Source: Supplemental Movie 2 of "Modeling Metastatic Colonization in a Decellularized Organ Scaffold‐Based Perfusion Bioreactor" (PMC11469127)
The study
The authors strip mouse organs of their cells, keep the remaining extracellular matrix scaffold perfused in a chamber with an optical window, add cells, and observe how they behave in it.

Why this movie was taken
It tests the chamber for following two cell types live. Human FM82-GFP-Luc melanoma cells (green, GFP) were injected through the trachea of a decellularized mouse lung lobe; 1 h later human T-cells engineered with a T-cell receptor against the melanoma antigen MAGE-A3 and labelled with Vybrant DiI dye (red, colour inferred from the dye) were injected through the aorta. Imaging was done after about 24 h of co-culture under perfusion. Single panel, one confocal/two-photon optical plane, 10x objective; the matrix is not evidently displayed. The printed clock runs from 00:00 to 02:03 h (43 frames, about 3 min apart if evenly spaced). Scale bar 100 µm.

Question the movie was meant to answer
Where are the T-cells relative to the melanoma cells, and how does each cell type move, if at all, over about 2 h?

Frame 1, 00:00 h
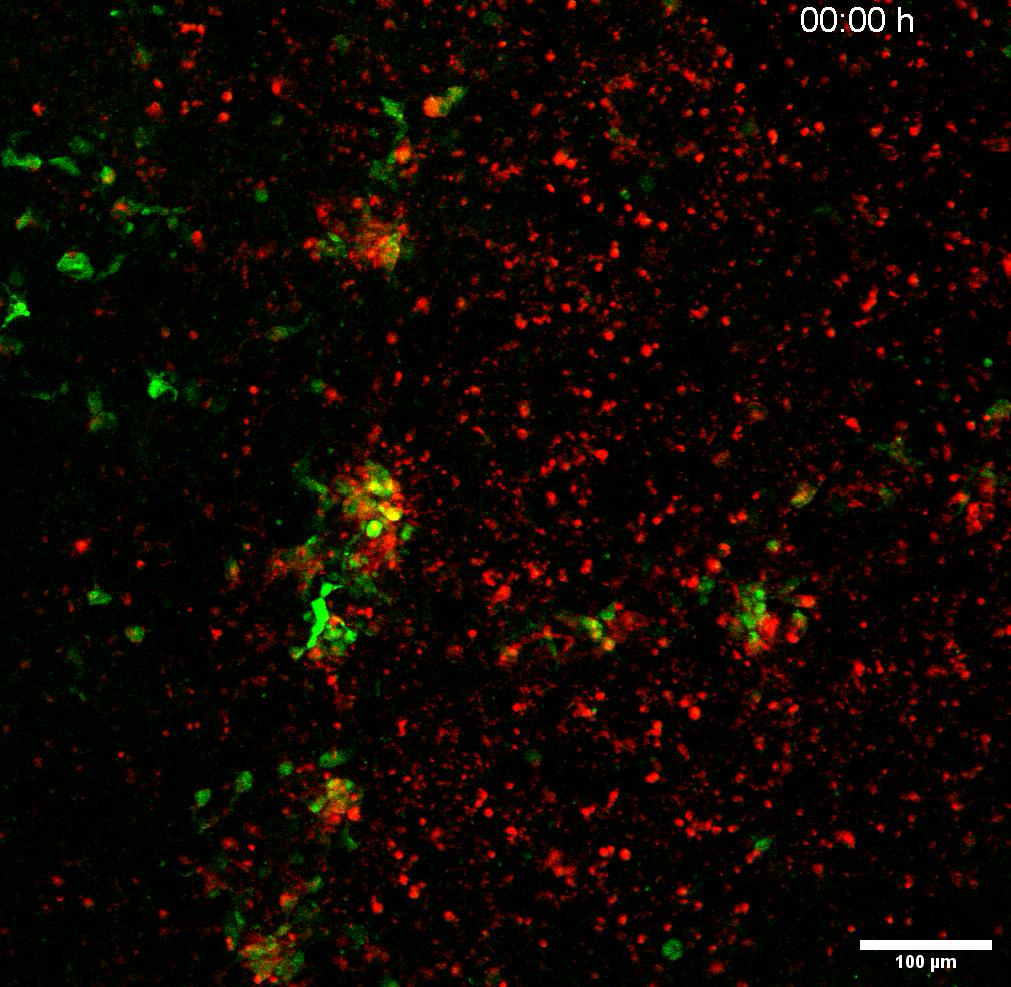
The system is a lung reduced to its extracellular matrix and refilled with two human cell types from opposite sides. GFP melanoma cells entered by the airways and DiI-labelled T-cells by the vessels, so basement membrane, without living epithelium or endothelium, probably lies between many of them. The T-cells' engineered receptor recognizes MAGE-A3 peptide on HLA. In other settings, recognition makes a crawling T-cell stop, form a synapse and release perforin and granzymes. T-cells often crawl several µm per minute, melanoma cells far more slowly, so two hours should distinguish searching from arrest.

After about a day together, T-cells are spread through most of the tissue as rounded, lymphocyte-sized bodies, many far from any melanoma cell; the smaller DiI specks may be fragments or cells partly out of plane. Melanoma cells are fewer and patchy. Some are elongated or branched, which suggests they have attached to matrix, and several of these lie where T-cells are sparse. Others sit in mixed clusters roughly 50–100 µm across, crowded with DiI signal. This could reflect antigen-driven gathering, or simply shared trapping in the scaffold. Overlapping labels could mean close contact, stacked cells or dye uptake; one frame cannot show recognition, killing or movement.

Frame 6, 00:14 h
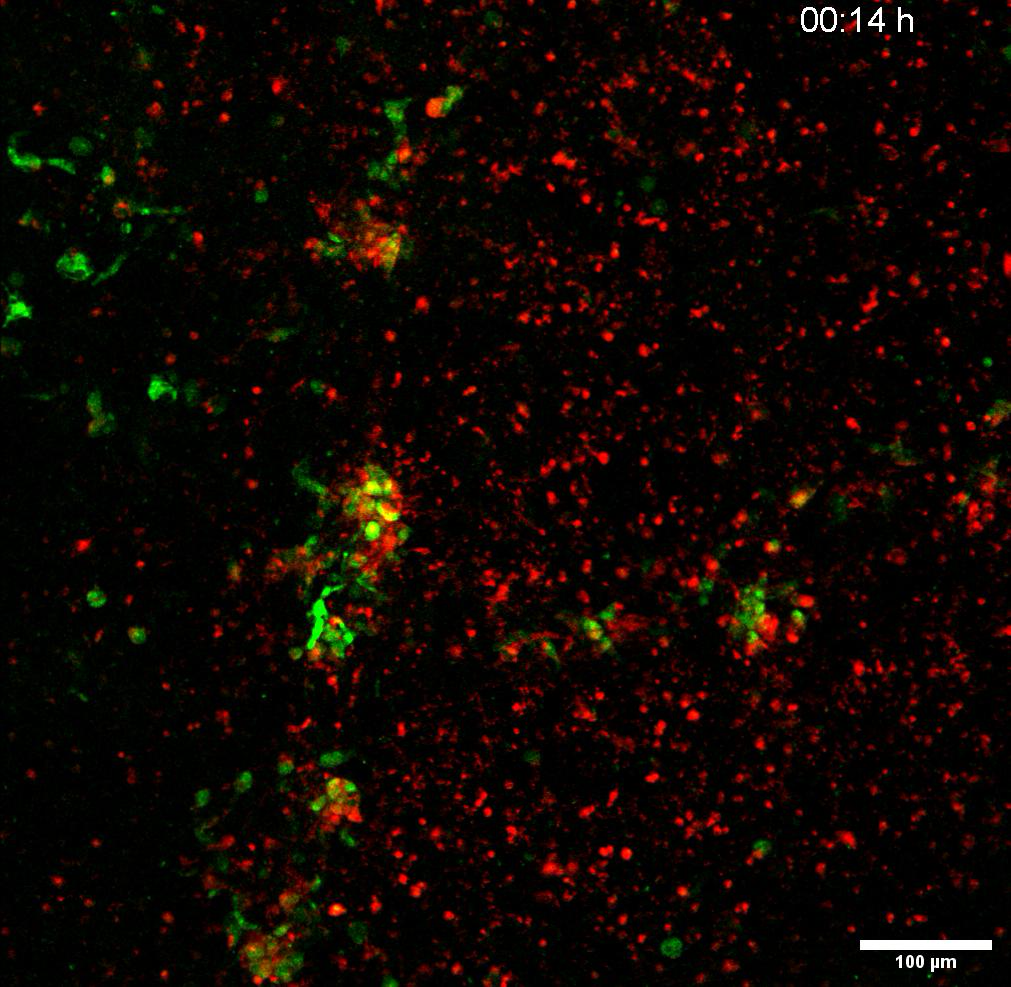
Most T-cells are holding position rather than searching. Of the larger DiI-labelled bodies that can be followed, including isolated ones far from any melanoma cell, about nine in ten shift less than 5 µm in 14 minutes, when steady crawling could have carried them tens of µm. Because this arrest is not confined to melanoma contacts, antigen recognition alone is a poor explanation. Confinement in the scaffold, few chemokine or adhesion cues without living endothelium, or poor viability are all plausible. A small motile minority is alive and polarizing, though: just below the central cluster one DiI-labelled cell stretches out and advances about 24 µm between 00:02 and 00:14, roughly 2 µm per minute, past neighbours that do not move.

Melanoma cells are remodelling more than migrating: in the T-cell-sparse region, one stretches into a curved, elongated form, one process thins and lengthens, and another cell rounds up. This suggests live, adherent cells probing matrix. The mixed clusters and one adjacent T-cell–melanoma pair persist, without evident loss of GFP that would suggest killing.

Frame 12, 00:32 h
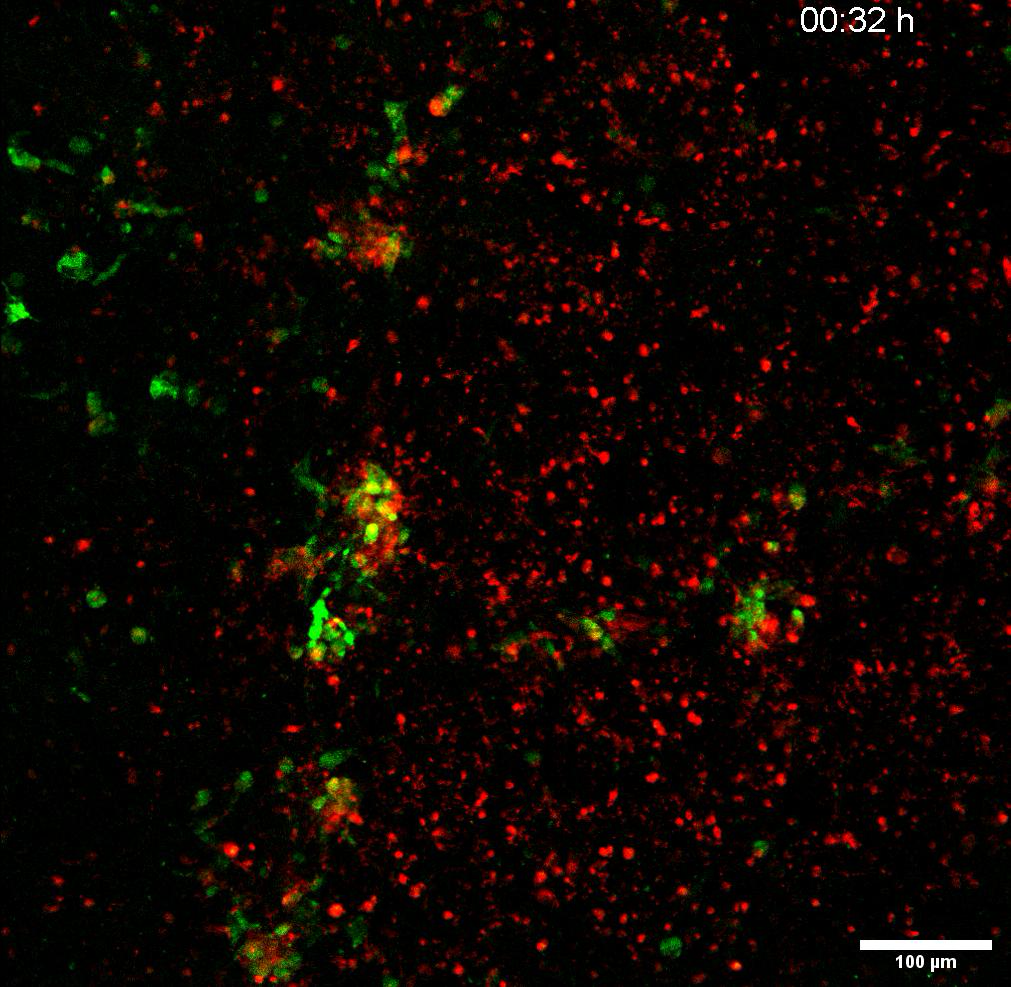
Melanoma cells keep pulling their processes in and pushing them out without relocating. In the central mixed cluster, the brightest one withdraws the long arm that reached toward the neighbouring T-cell-rich clump: the arm thins and looks beaded, while the cell body stays put. This is probably actomyosin-driven retraction after adhesions release. Early injury from a T-cell could also pull a process in, but GFP stays bright and no fragmentation is clear, so killing is not shown.

T-cells remain mostly arrested: close to nine in ten trackable bodies move less than 5 µm in these 18 minutes, strengthening the view that antigen contact is not what stops most of them. A few do crawl. Between the upper and central clusters a DiI-labelled cell comes into view at about 00:23, elongates and advances roughly 10 µm by 00:32, and in T-cell-rich tissue above the distant cluster another travels about 25 µm, both past stationary neighbours, which argues against bulk drift. Near the distant cluster a double-labelled body becomes rounder and mostly GFP-positive, as if a T-cell had detached; movement through the single optical plane could look the same. The other T-cell–melanoma pair, above the upper cluster, stays together.

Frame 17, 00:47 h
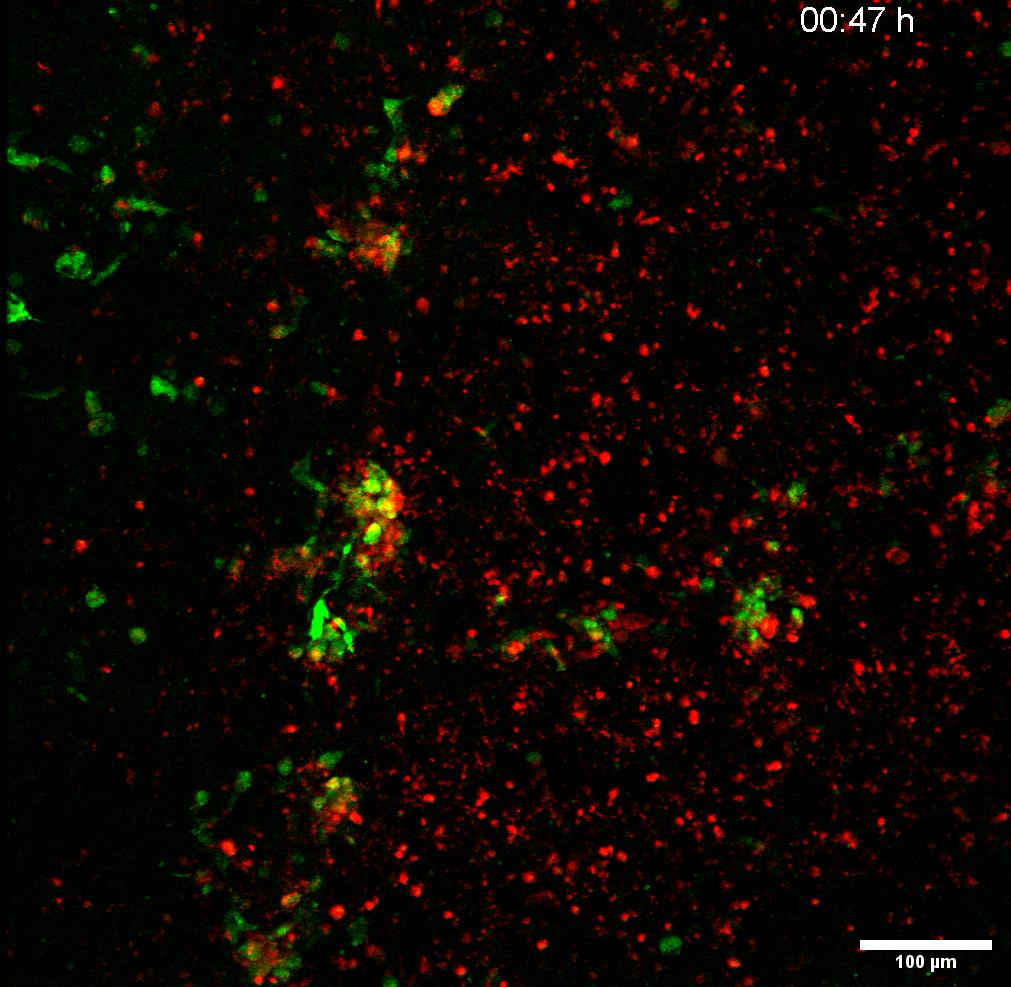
A T-cell is now plainly crawling. In the T-cell-sparse region below the main group of spread melanoma cells, one DiI-labelled cell moves about 35 µm from 00:35 to 00:47, keeping a steady heading at close to 3 µm per minute while its neighbours stay put. That is slow beside the roughly 8 µm per minute reported for highly active cytotoxic T-cells in mouse bone marrow (PMC10371334), but it shows that the matrix can support T-cell migration after a day. Nine in ten trackable T-cells still hold position, so arrest probably differs from cell to cell.

Elsewhere in sparse tissue, a DiI-labelled body is suddenly beside a dim melanoma cell at 00:47, where none was evident three minutes earlier; it could have crawled in or entered the optical plane. Between the clusters, a small GFP-positive body about 7 µm across appears next to a T-cell group and shifts about 7 µm along it.

Melanoma bodies stay anchored. The brightest central cell continues to lose its arm, which shrinks to a faint thread above a tapered body, while a separate GFP-positive spindle brightens beside the T-cell-rich clump. In the sparse region another cell shortens and thickens its trailing process. The older pair remains together with GFP intact. One isolated melanoma cell dims, which may be focus or death.

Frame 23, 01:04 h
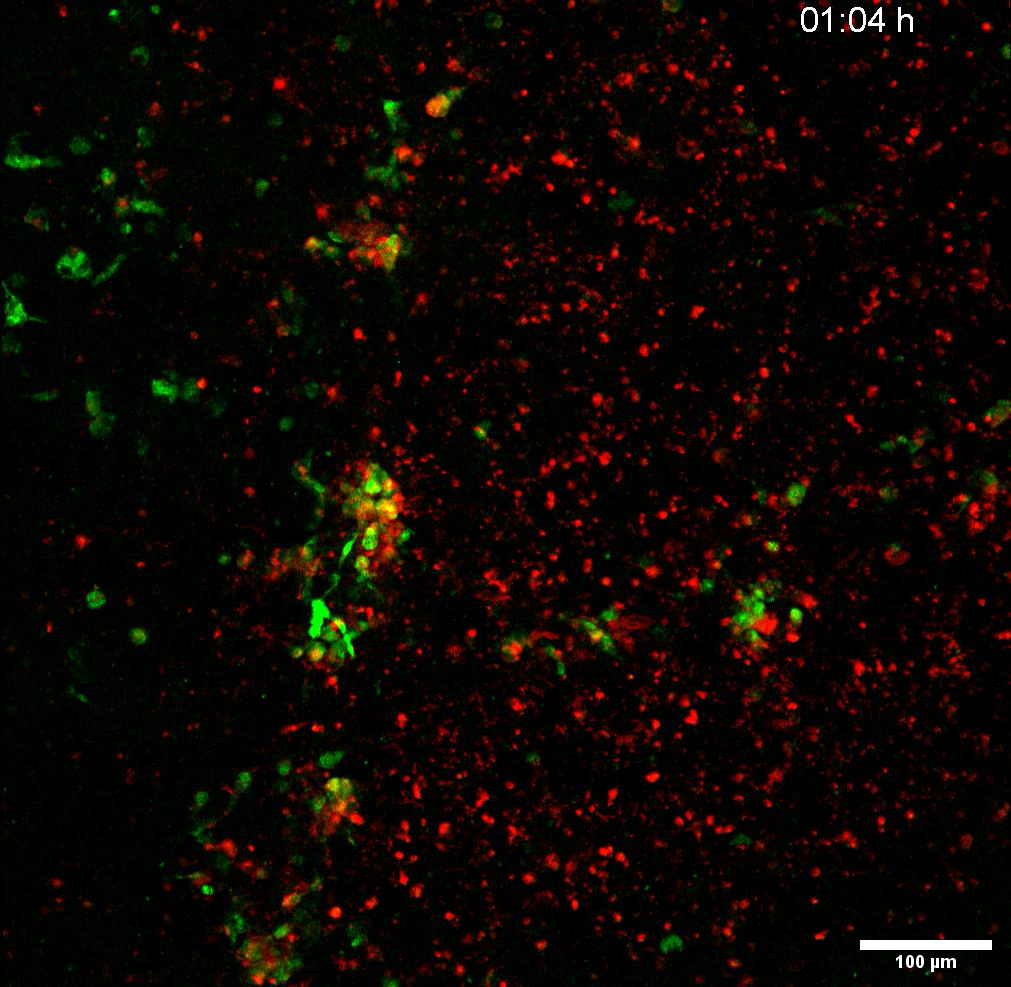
The crawling T-cell keeps searching. It covers more than 50 µm between 00:47 and 01:01, still about 3 µm per minute, lies over a faint melanoma cell at about 00:55, leaves it within one or two frames and turns onto a new heading. It therefore made no lasting stop there; antigen may have gone unrecognized, or the two cells may lie at different depths or on opposite sides of basement membrane. Most isolated T-cells have still not moved.

The small GFP body beside the T-cell group also travels: it slides about 16 µm past the DiI-labelled cells, mostly after 00:52, then dims at 01:01 and is gone by 01:04. Because it was moving as it faded, leaving the optical plane or being carried off explains the loss at least as well as perforin-type rupture. It may be a melanoma fragment rather than a whole cell.

Melanoma cells are still reshaping in place. In the central cluster, the brightest cell becomes blunter, while the GFP-filled strand above it grows longer and brighter. In the sparse region, two elongated cells shorten their processes while a neighbour spreads thin arms. In the older pair, the centres of the two labels draw from about 8 to 5.5 µm apart and overlap more, consistent with closer apposition or dye transfer.

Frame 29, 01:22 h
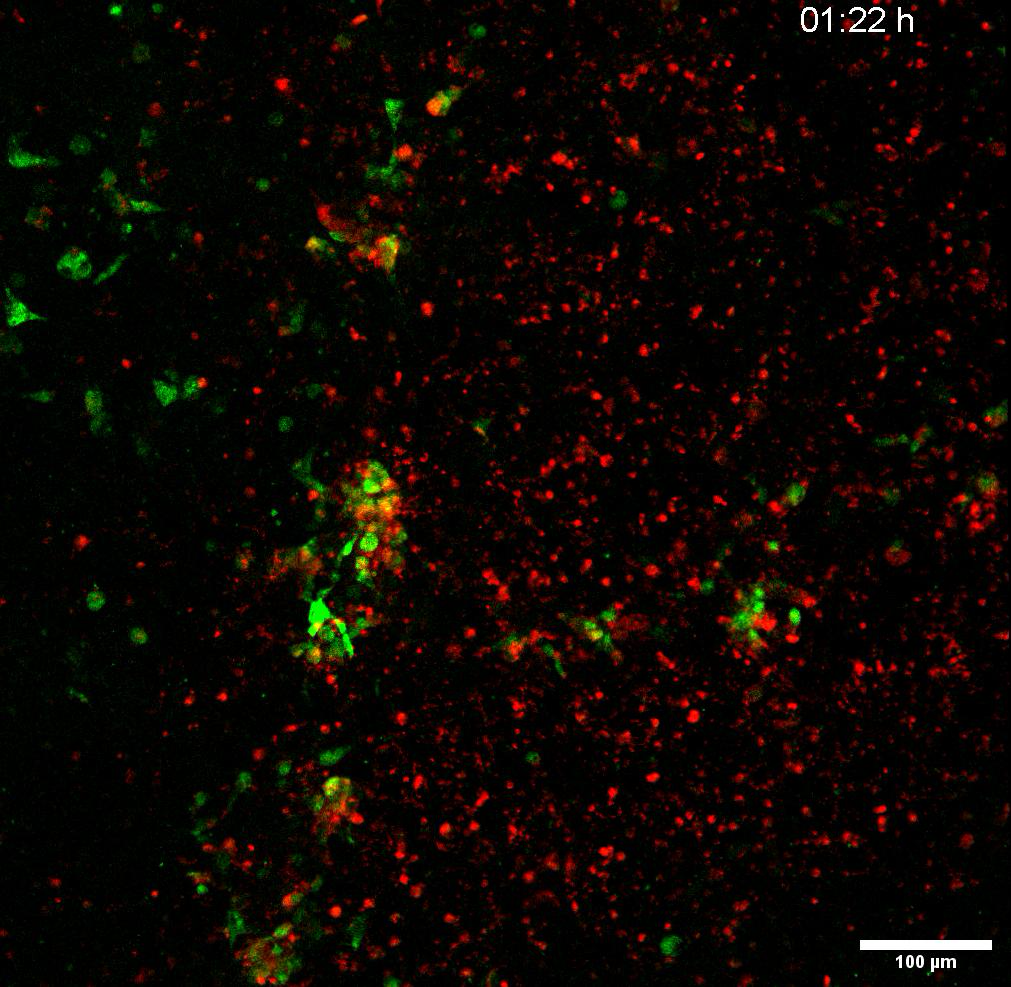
Melanoma cells are still testing the matrix with their processes rather than travelling. Above the upper cluster, one draws its body into a triangle and strings a thin process toward the neighbouring GFP-positive cell below. In the central cluster, the brightest cell grows a short new process from its blunt top, starting at about 01:13, so it can still protrude after losing its long arm, which argues against lasting injury. Out among the T-cells, a faint elongated melanoma cell becomes rounder and brighter, which may be retraction or a shift into the optical plane.

T-cells mostly remain arrested, with about nine in ten moving less than 5 µm. At the edge of the upper cluster DiI signal resolves into a long, tapered shape, suggesting a polarized T-cell or several aligned ones. A new DiI-labelled body appears in sparse tissue at 01:22. The one that arrived beside the dim melanoma cell by 00:47 stays attached, and that melanoma cell grows brighter rather than losing GFP.

The older T-cell–melanoma pair endures, its label centres still about 6 µm apart, so close apposition holds. Lasting contact without GFP loss is compatible with recognition: in three-dimensional culture, more than 90% of single T-cell contacts with two melanoma lines were survived (PMC8410835). It shows no killing.

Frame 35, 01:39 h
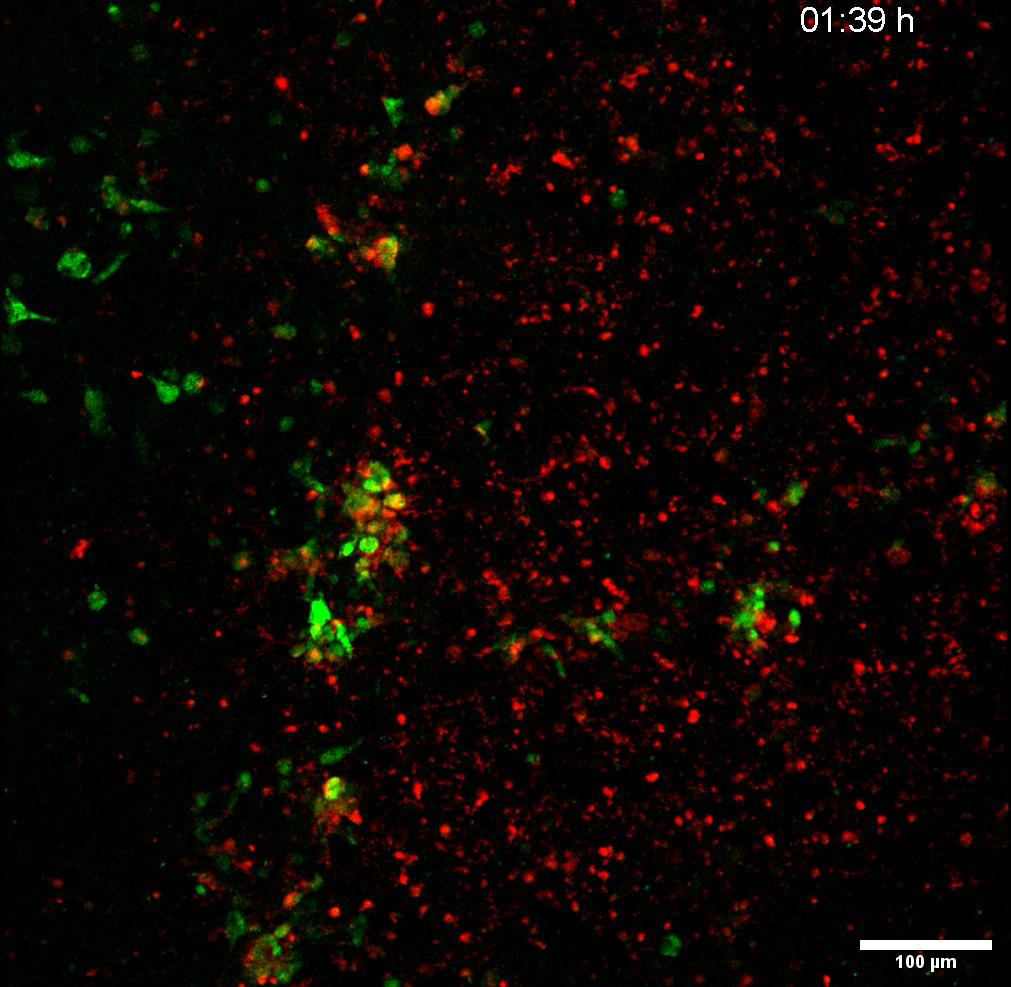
Melanoma cells are now mostly in a retracting phase. In the central cluster, the beaded GFP strand between the brightest cell and the T-cell-rich clump breaks up: its upper part gathers into a rounded body against the clump, and the brightest cell blunts again. Above the upper cluster, the triangular cell loses its thin downward process. These withdrawals fit adhesion release and actomyosin pulling. Retraction is not universal, since the elongated cell just above the lower cluster lengthens a thin tip.

A T-cell may be docking in the sparse region. A DiI-labelled body jumps about 10 µm between 01:22 and 01:25, then stops and slightly elongates, while a nearby melanoma cell extends a fine process that ends almost at it. Stopping there would fit contact, but recognition is unproven. Farther down the sparse region another DiI-labelled body moves about 10 µm while changing shape. In T-cell-rich tissue a third stretches out with a trailing tail, advances about 16 µm and rounds up again by 01:37, the crawl-and-stop pattern of a polarized lymphocyte. The tapered one at the upper cluster becomes more compact.

Most other T-cells remain arrested. The older pair persists with GFP intact, so there is still no clear killing.

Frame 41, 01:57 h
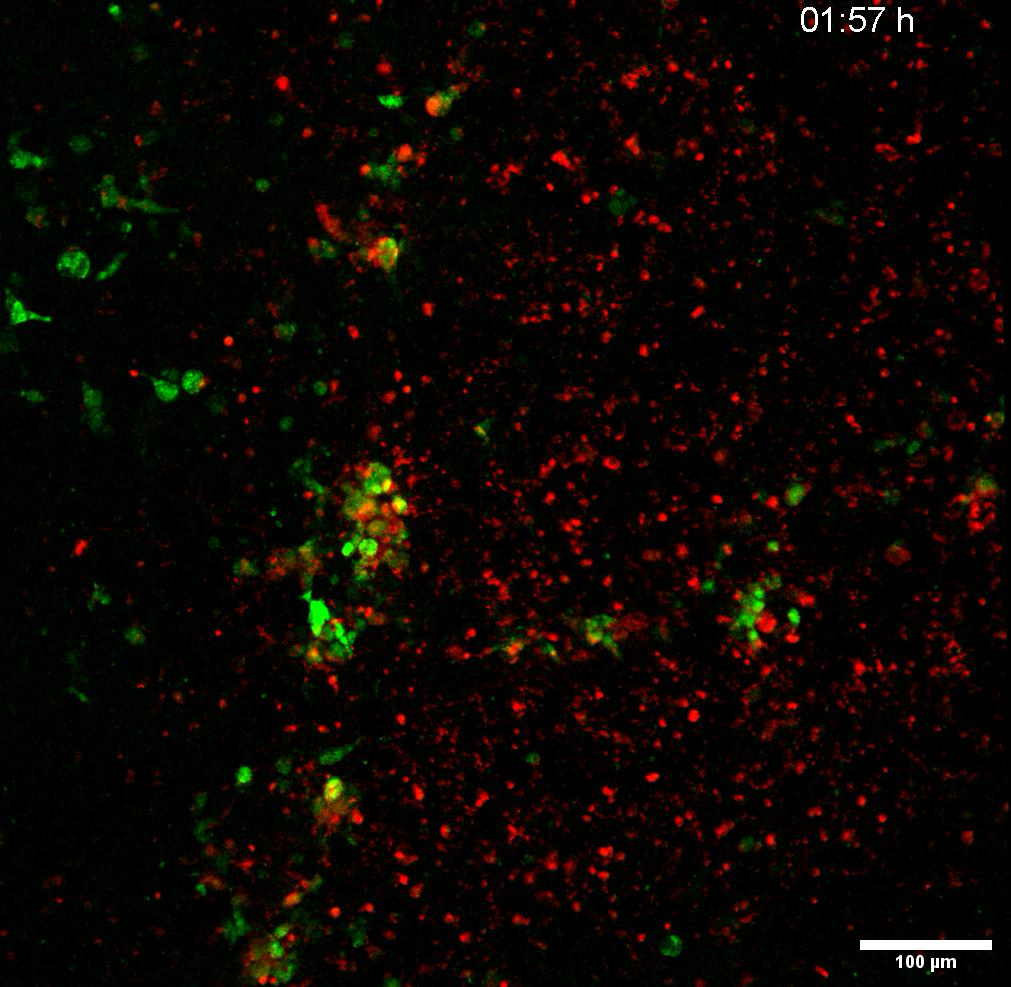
Melanoma cells reshape sharply, and one may be dying. In the T-cell-sparse region, a cell that had stayed round and bright since early in the movie shrinks and collapses into irregular lobes between about 01:48 and 01:54, losing roughly half its GFP signal. Membrane failure or apoptotic breakup could do this; re-spreading or leaving the plane are less complete explanations for the lobes, and no T-cell is attached, so direct killing has no support here.

Other changes look contractile. Above and to one side of the lower cluster, a melanoma cell loses its thin process, about 20 µm long, between 01:51 and 01:57 and becomes a bright, compact ball. Above the upper cluster, the triangular cell contracts into an oval by 01:48, and between the mixed clusters another withdraws its slender process. The brightest central cell does the opposite: it pushes a fine process from its far shoulder, away from its old arm and toward a separate DiI-rich patch.

Most T-cells remain arrested. The DiI-labelled body that met the slender process stays within about 2 µm of its stopping point, as expected of a docked or trapped cell. Another appears nearby and then stays put, while several near the slender process rearrange. The older pair remains together with GFP intact: durable contact, but no demonstrated killing.

